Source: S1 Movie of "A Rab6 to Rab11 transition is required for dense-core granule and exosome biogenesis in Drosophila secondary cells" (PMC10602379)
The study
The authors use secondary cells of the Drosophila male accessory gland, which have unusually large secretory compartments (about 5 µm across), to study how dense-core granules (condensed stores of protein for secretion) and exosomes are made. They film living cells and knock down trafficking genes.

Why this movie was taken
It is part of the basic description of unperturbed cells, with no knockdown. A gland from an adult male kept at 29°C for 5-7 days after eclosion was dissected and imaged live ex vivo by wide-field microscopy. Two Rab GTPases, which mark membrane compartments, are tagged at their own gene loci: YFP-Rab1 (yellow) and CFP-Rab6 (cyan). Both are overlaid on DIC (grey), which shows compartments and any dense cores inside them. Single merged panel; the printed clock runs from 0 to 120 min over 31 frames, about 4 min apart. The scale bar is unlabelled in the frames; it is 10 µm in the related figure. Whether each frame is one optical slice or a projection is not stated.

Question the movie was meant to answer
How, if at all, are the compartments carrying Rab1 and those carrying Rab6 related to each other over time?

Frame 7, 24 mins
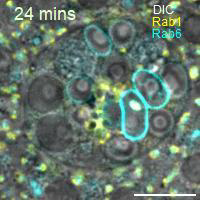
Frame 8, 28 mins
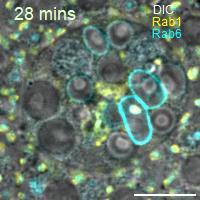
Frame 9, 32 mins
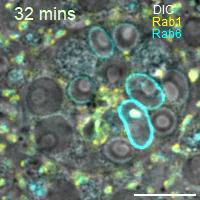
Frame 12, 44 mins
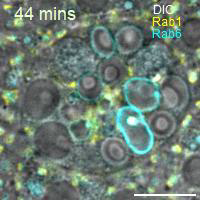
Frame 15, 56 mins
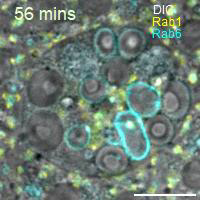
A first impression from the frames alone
One growing vacuole goes from Rab1-enclosed to Rab6-ringed. Seen: a dark body about 1.1 µm wide inside Rab1 membrane (24 min) widens to about 2.2 µm with Rab1 on all sides (32 min). A faint rim with more Rab6 than Rab1 appears at 36-44 min, and a closed Rab6 ring about 4 µm across at 56 min. A Rab6-rich patch sits where it touches the Rab1 membranes at 36-56 min. Established in other cells: Rab1 is early-Golgi and Rab6 is trans-Golgi. Inference: a secretory compartment may arise by a whole Golgi-derived membrane maturing and swelling, with Rab6 entering first at the Golgi-facing contact. Reservations: Rab1 membrane may only have wrapped it, it lies against the faint outline of the nucleus at 36-44 min, and this is a single event.

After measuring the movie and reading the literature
Golgi-born vacuole swaps Rab1 for Rab6
In one fly gland cell, a tiny compartment inside the Golgi cluster swells over about half an hour while its edge loses the early-Golgi marker Rab1 and gains the late-Golgi marker Rab6, which is the very event the source paper shows in its Figure 2.

What cannot be tested comes first: each frame is one wide-field plane with no independent membrane marker, so nothing here proves that Rab1 sits on the vacuole's own membrane, and no perturbation tests the cause.

The observation itself is real, in 1 of 1 vacuole followed. A dark body about 1 µm across lies inside Rab1-labelled membrane at 24 min, reaches about 3 µm by 32 min, peaks at about 3.2 µm at 56-60 min (not 4) and then shrinks. It can be followed in every frame.

The best available test of mere wrapping is the side facing away from the Golgi cluster. There Rab1 falls from 59 units at 24 min to 43 at 32 and 10 at 40 min, even when the fitted rim is deliberately misplaced. A nearby established Rab6 ring stays low in Rab1 and steady in Rab6, so this is not fading or display scaling. The paper's separate-channel panels show the same faint rim. Rab6 on that side rises only from 23 to 34 units during the Rab1 loss and to about 45 by 60 min. Its dips at 44 and 52 min go against a smooth rise, and after 56 min the ring brightens mainly because it contracts: Rab6 summed around the rim levels off.

In S2 Movie, the only other Rab1/Rab6 movie, two compartments fuse while Rab6 rises and Rab1 falls. I count this as a partial repeat, because the whole field loses half its Rab1 over the same time.

The extra claim, that Rab6 enters first at the Golgi contact, is not supported. A bright Rab6 patch exists at 36-56 min, but its peak lies anywhere from on the rim to about 1 µm outside it, and in S2 Rab6 did not consistently favour the Rab1-rich side. A trans-Golgi element beside the vacuole explains it as well or better.

The source paper settles novelty. Fig 2, drawn from this movie, arrows this vacuole and describes its growth, loss of Rab1, gain of Rab6, outward movement, contraction and later dense core, seen four times in different glands. The text concludes that Rab1 compartments directly become Rab6 compartments, S3 Fig adds fusion and Fig 9 makes it the model's first stages. Earlier work found that the first large compartments are Rab6-positive and need Rab6, and yeast cisternae mature similarly. The first reader correctly rediscovered the paper's stated result. Only the site of Rab6 arrival goes beyond it, and the evidence does not favour that.

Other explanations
1. Rab1 membranes only wrap a Rab1-free vacuole, which then leaves them. For: the vacuole does move away from a Rab1 cluster that stays bright, and one wide-field plane cannot exclude it. Against: Rab1 is present on the far side at 24-32 min and fades there; Fig 2 B' and C' show a thin rim in the separate channel. About 0.10.
2. A pre-existing Rab6 vacuole moved into the plane. For: single plane. Against: gap-free growth from a Rab1-dominated rim. About 0.02.
3. Nuclear outline mistaken for the rim at 36-44 min. Against: the Rab6 ring closes around a separate body and moves away. Under 0.02.
4. Bleaching or scaling. Against: field-corrected trend unchanged and the reference ring steady. Under 0.02.
5. For the patch only: a trans-Golgi element beside the vacuole. For: peak often outside the rim, similar spots elsewhere in the cluster. About 0.65, against 0.35 for a domain of the vacuole or a fusing carrier.

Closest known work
PMC10602379 (opened): the nearest; same vacuole, movie and conclusion. Left over: only where on the rim Rab6 arrives, and that did not hold up. PMC6492190 (opened at keyword passages): maps Rabs in secondary cells, including unfixed glands; the first large compartments are Rab6-positive and Rab6 is needed for all classes; the passages found show no tracked Rab1-to-Rab6 switch. PMC12361456 (opened at keyword passages): cites Wells 2023 for Golgi-derived Rab6 precursors. PMC6703704 (opened at keyword passages): yeast Golgi cisternae exchange late markers, with Ypt6 (Rab6) appearing with Sys1 before Sec7; much smaller cisternae, no Rab1 exchange in those passages. PMC10950332 (abstract only): yeast cisternal maturation. Thomas et al. 2021, cited by the authors for yeast, was not opened.

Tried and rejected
Contact-first recruitment: S1 Rab1 and Rab6 correlate along the rim at 28-44 min (r 0.62-0.90), as overlap with a Golgi cluster carrying both would give; in S2 the right compartment goes from r 0.37 to -0.53 and the fused one ranges -0.07 to 0.35. The left S2 compartment is contaminated by its bright Rab6 neighbour, and S2 centres were placed by hand. S3 and S4 were viewed and set aside: no Rab1. Corrected from my first report: PMC6492190 is not a fixed-tissue study only, and S2 is a partial repeat. Searches found no other report of this switch in secondary cells.

